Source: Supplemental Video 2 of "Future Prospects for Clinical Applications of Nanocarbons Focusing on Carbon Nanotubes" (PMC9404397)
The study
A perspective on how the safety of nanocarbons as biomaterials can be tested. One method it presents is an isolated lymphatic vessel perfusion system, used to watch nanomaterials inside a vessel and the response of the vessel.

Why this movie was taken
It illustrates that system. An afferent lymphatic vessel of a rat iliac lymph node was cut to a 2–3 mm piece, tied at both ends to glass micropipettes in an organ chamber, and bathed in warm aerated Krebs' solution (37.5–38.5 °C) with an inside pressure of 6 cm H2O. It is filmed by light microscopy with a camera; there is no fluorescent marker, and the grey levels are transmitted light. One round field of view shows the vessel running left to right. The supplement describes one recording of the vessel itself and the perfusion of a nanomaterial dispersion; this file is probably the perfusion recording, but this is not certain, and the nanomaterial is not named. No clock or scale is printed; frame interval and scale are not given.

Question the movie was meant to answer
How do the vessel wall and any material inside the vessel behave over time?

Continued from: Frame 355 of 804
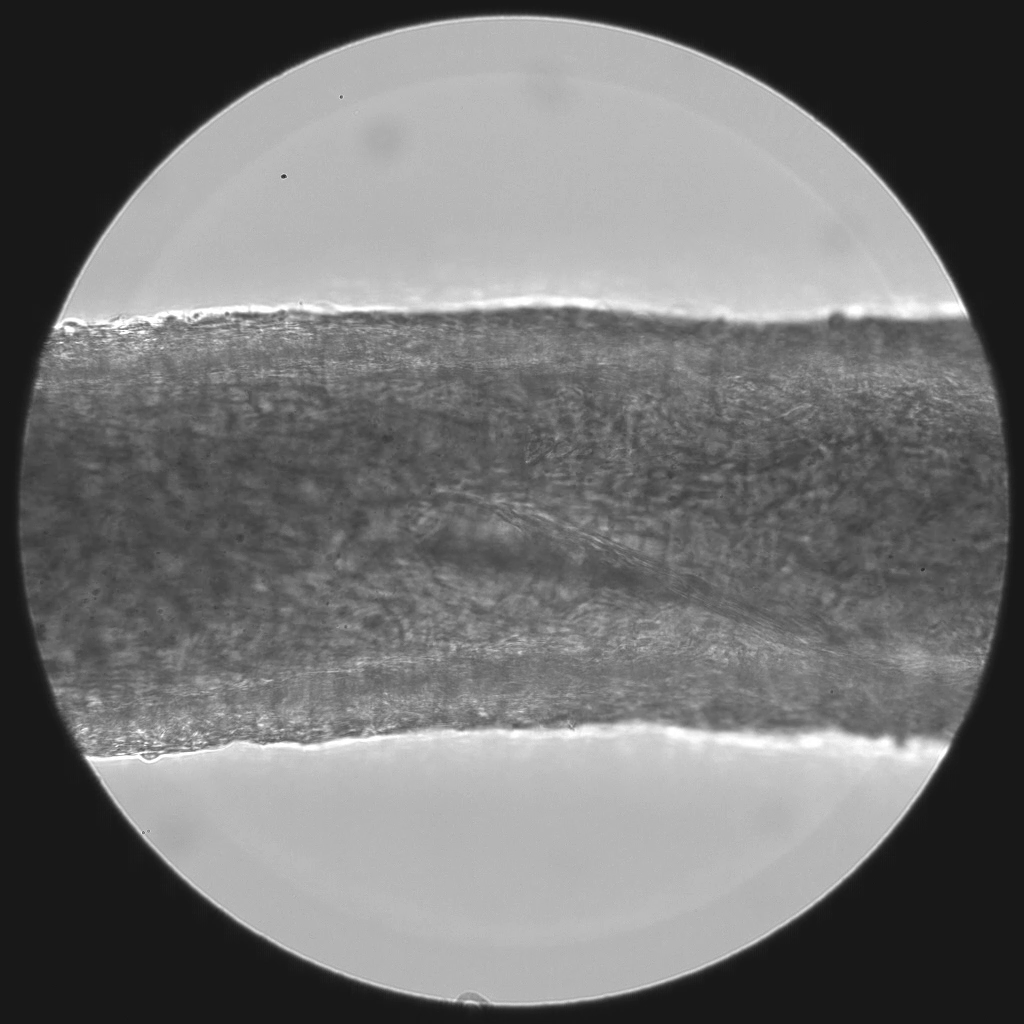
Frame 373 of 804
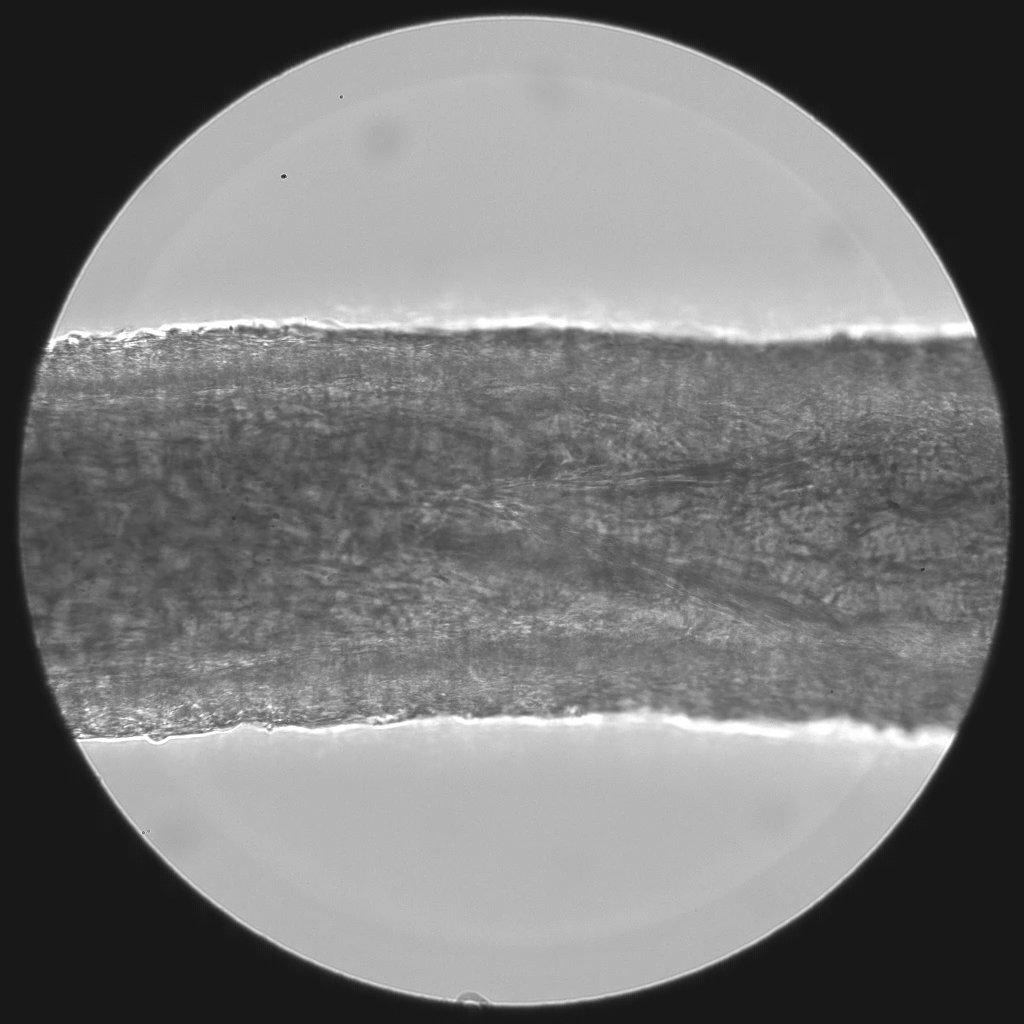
The lymphatic muscle is in the fast part of its second squeeze. The margins converge along the whole visible segment, still speeding up slightly, and the vessel narrows by another 8%, matching the loss from frames 89 to 107. Such repeatable shortening suggests that calcium release and entry recover fully between beats and again drive similar cross-bridge cycling. The strength is not fading, though the peak has not been reached.

As the circumference shrinks, the upper strand of the V reappears, while the upper part of the lower strand loses definition. The same strand shows in the companion recording of the clear vessel, so it belongs to the wall or valve and not to the dispersion: either a leaflet base or a fold that always buckles in one place. It is not evidence of a valve opening or closing.

Dark specks on the V's open side slip along the vessel toward its open end, faster than the wall moves lengthwise, just as in the first squeeze. They run against the flow of the filling phase. Contraction is pushing the contents on this side back from the valve, which is natural for an upstream segment with no inlet valve in view.

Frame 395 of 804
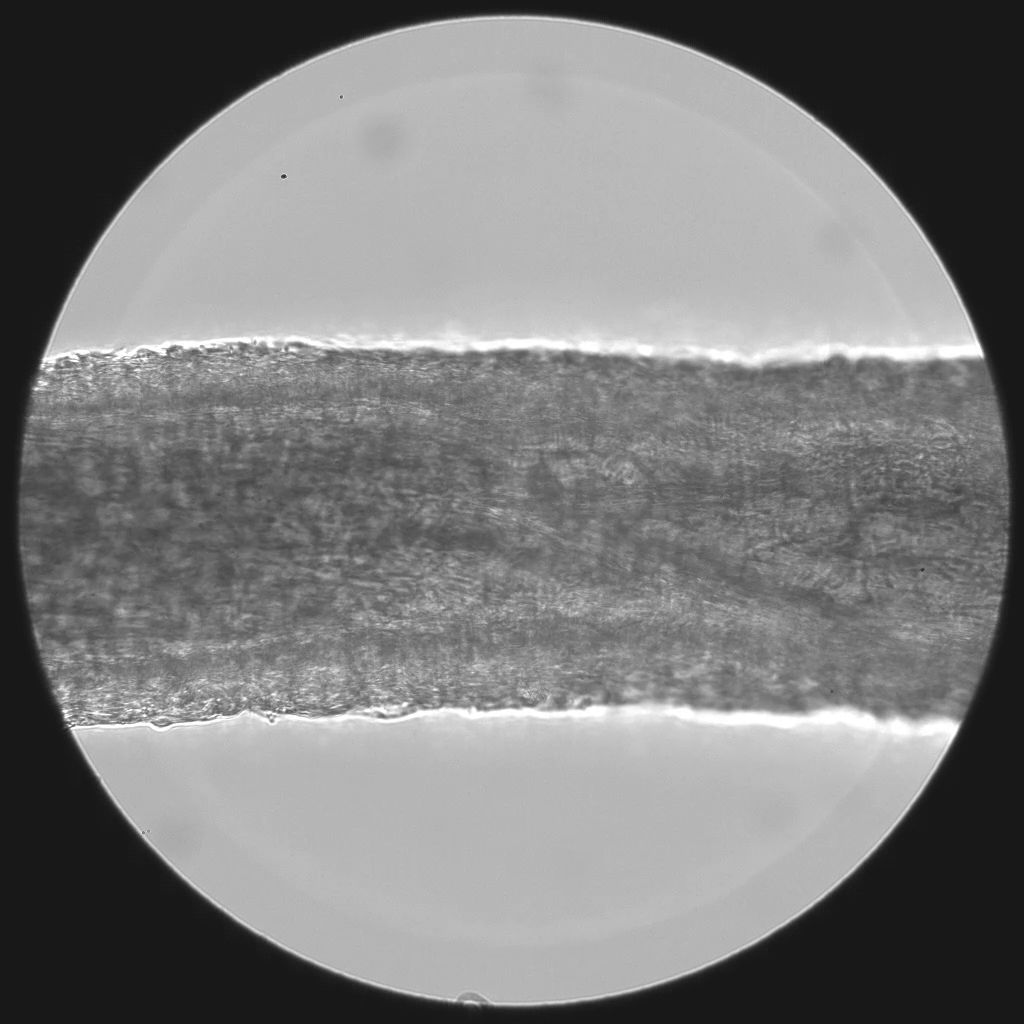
The lymphatic muscle carries its second squeeze on toward its peak. Both walls still converge along the whole segment, and the upper margin again moves further. The vessel loses about another 8%, close to the first beat's loss at this stage, with hints of slowing at the end. At roughly three-quarters of its filled width, it nears the first beat's limit. Such similar depth suggests steady filling and muscle force. Slowing probably comes as active muscle, weaker at short lengths, approaches balance with inside pressure, while calcium begins to fall.

As the lining goes slack, the upper strand of the V sharpens, then breaks up as before, and crosswise striations spread. A pointed dark patch and a curled fold emerge beside the valve, where they also appeared in the first squeeze, so they are probably recurring wall folds. The dark clump of the first squeeze was different: it lay farther toward the open end and travelled.

On the V's open side, specks keep moving away from the valve while losing speed with the squeeze. Near the end, specks beyond the apex are moving in the outflow direction. The squeeze thus drives the contents out of the valve region both ways, and nothing is seen to attach.

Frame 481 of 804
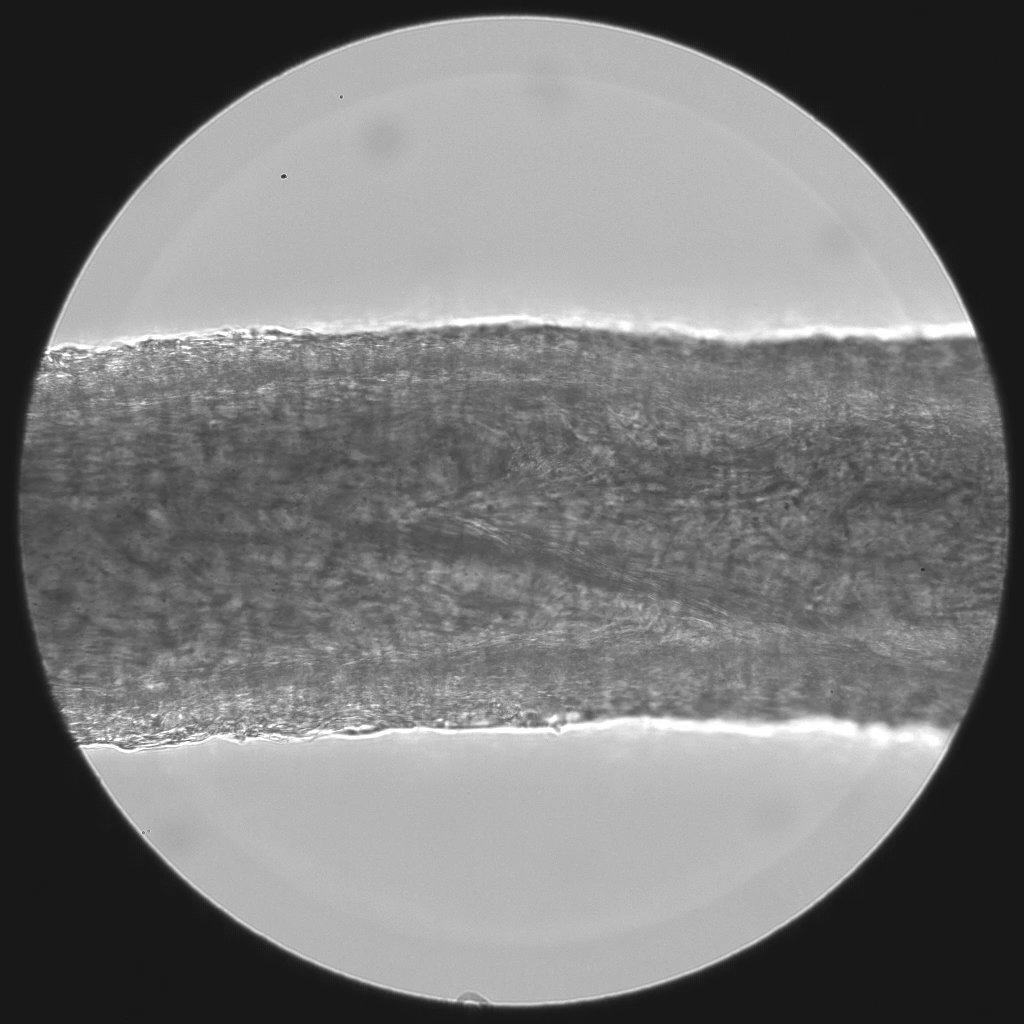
The lymphatic muscle passes the peak of its second squeeze and begins to relax, so a second contraction has now been reversed. The walls creep inward by about another 6%, pause at roughly 70% of the filled width, then separate with growing speed, regaining a little over a third of the lost width. This closely matches the first beat's stage at frame 215, supporting the cycle of about 266 frames and a rhythmic pump over a passive pressure dip. During the pause, muscle tension and inside pressure are probably near balance; falling calcium and myosin dephosphorylation then let pressure win. The lumen is at its palest during the pause, to the same level as in the first beat, so each stroke empties the segment equally.

The contents first keep leaving beyond the V's apex, stall with the wall, and then, as it reopens, specks on the open side head back toward the valve.

As the wall stretches, the curled fold opens out and the lower strand lengthens and sharpens, while a short part of its V partner returns. Their reversal with width points to deformation of attached wall or valve tissue, but shows no leaflet closing. No speck is seen to stay behind on the lining.

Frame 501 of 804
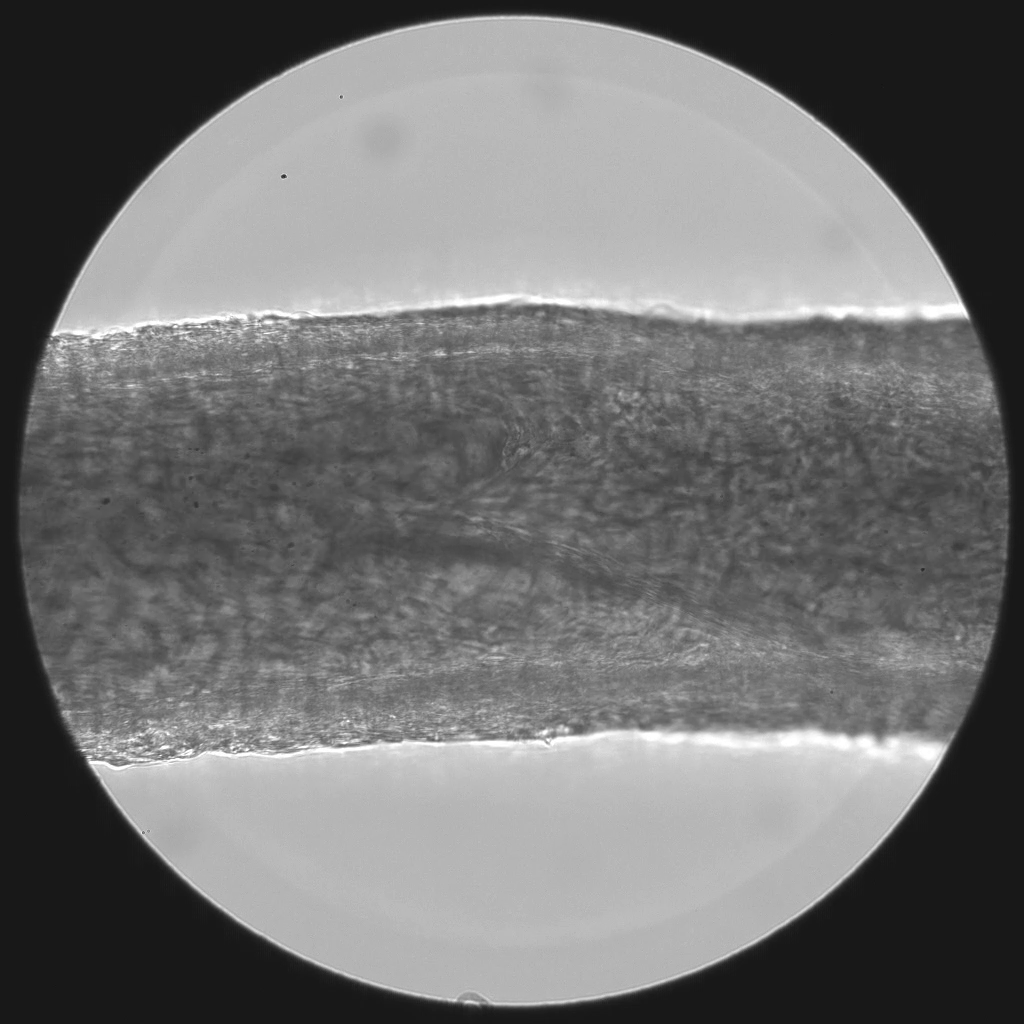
The lymphatic muscle keeps relaxing and the segment refills. Both walls move outward at a fairly even pace and by similar amounts along the whole visible length, and the vessel widens by about 9%. This nearly repeats the first beat's stage at frame 235, so relaxation is as reproducible as contraction. Calcium removal and cross-bridge release are probably completing on the same schedule, with no sign of lingering constriction, while inside pressure stretches the softened wall.

As the lining is pulled taut, the curved fold returns beside the valve strand, the V's upper partner breaks up, and the strand's lower end moves outward with the wall. This supports an attached structure that follows the circumference, without showing leaflet motion.

Most specks on the V's open side travel toward the valve, as in the first refilling. Filling therefore brings in loose contents from that end, against the direction they took during the squeeze. The reversal each half-beat shows that these specks ride in the fluid; it does not tell whether other, finer material has adhered.

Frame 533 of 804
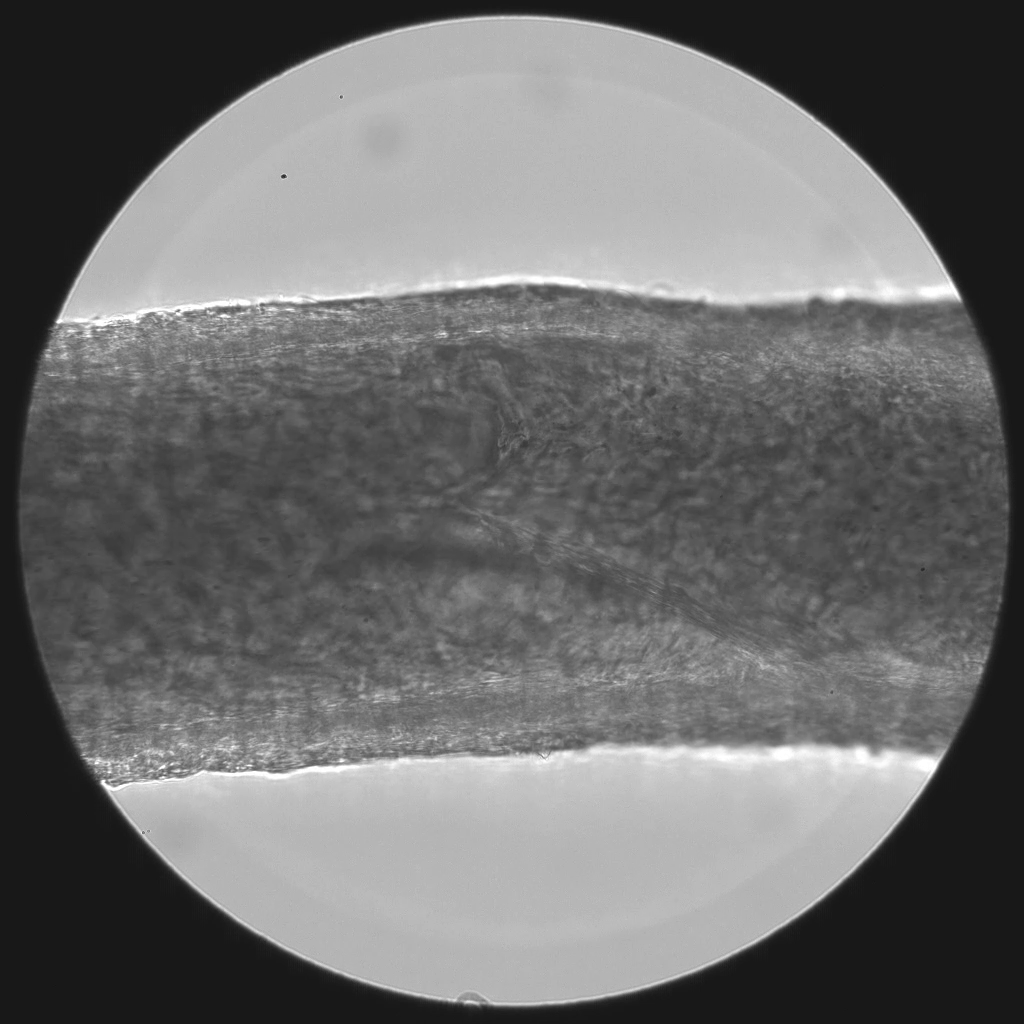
The lymphatic muscle finishes relaxing from its second beat, and filling slows as the segment nears its full calibre. Both walls move outward along the whole visible length, widening the vessel by about 8–9%, more of it early in the interval. This closely matches the first recovery at frame 267, so the pump has twice reopened with no sign of residual constriction. Active tension is probably near its diastolic low, leaving stretched collagen and elastic fibres to balance the inside pressure.

As the lining tightens, the oblique strand sharpens and straightens, and the curved fold again becomes an arc above its upper end. That repeat strengthens the case for anchored valve tissue, but shows no leaflet opening or closing.

Specks on the V's open side keep moving toward the valve, at around 1% of the vessel's width per frame, so filling is drawing material in. A few slower spots close to the valve creep the opposite way, perhaps shifting wall texture or a swirl behind a leaflet. A dark spot darkens in the granular cluster there without clear travel; a focus change or a passing particle could explain it, and lasting adhesion is not shown.

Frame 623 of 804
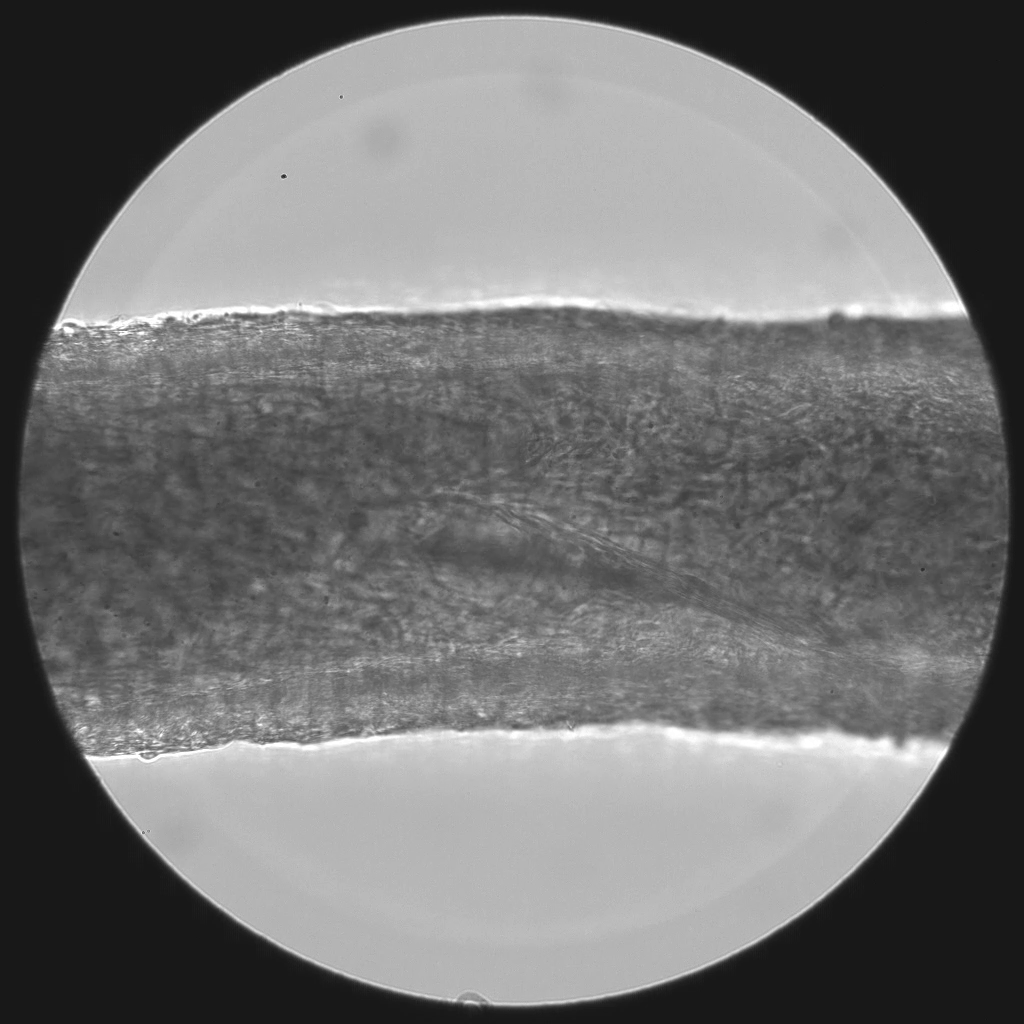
The lymphatic muscle begins a third squeeze after completing another filling phase. The vessel first widens by only a few percent, then holds near its full calibre for much of the interval. Both walls then turn inward, gently at first and fastest at the end, leaving it about a tenth narrower than at the previous note. This stage follows its counterparts at frames 89 and 355 by almost equal intervals, so the rhythm holds at about 266–268 frames. Such regularity makes a passive pressure dip unlikely and suggests a stable pacemaker: during the pause, muscle cells probably depolarise slowly toward threshold, as recorded in mouse collecting lymphatics (PMC12425481), then calcium entry restarts cross-bridge cycling.

During the pause the specks again stream one way on both sides of the valve, toward and beyond the V's apex, at about 1–2% of the vessel's width per frame, with none followed the other way. Forward transport through the probably open valve thus belongs to the filled phase, when this wall is nearly still. On the open side the stream stops and turns as the walls move in.

As the wall shortens, the curved fold fades and crosswise striations return, while the oblique strand remains, again consistent with anchored tissue deforming or shifting through focus.

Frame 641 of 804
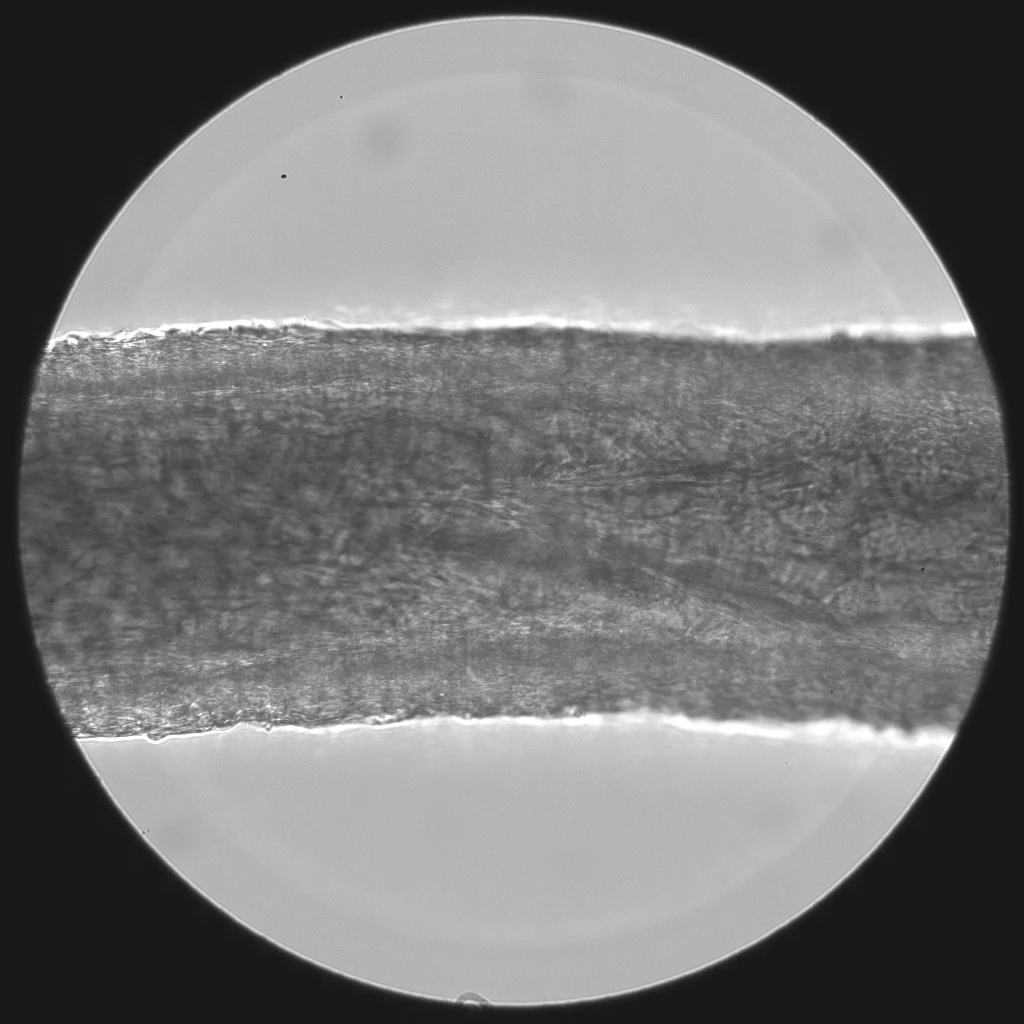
The lymphatic muscle is now in the rapid part of its third squeeze. Both walls converge, slightly faster toward the end, and the vessel narrows by another 8%, almost exactly the loss at this stage of the first two beats. The force is therefore holding up over three cycles, which suggests that calcium handling and energy supply recover fully during each pause. The narrowing is similar along the visible segment, so the muscle cells still appear to be activated nearly together. The upper margin moves further over much of the length, but the lower one contributes at least as much at one end; that probably reflects a slight tilt of the tethered vessel rather than a stronger upper wall.

As the lining slackens, the V's upper strand returns while the upper part of the lower strand blurs, and a dark crease forms near the V's open end. This third recurrence favours anchored tissue buckling or shifting through focus. Most specks on the V's open side again move away from the valve, toward the open end, as in both earlier squeezes. Contraction therefore pushes back part of what filling brought in, on this side of the valve.

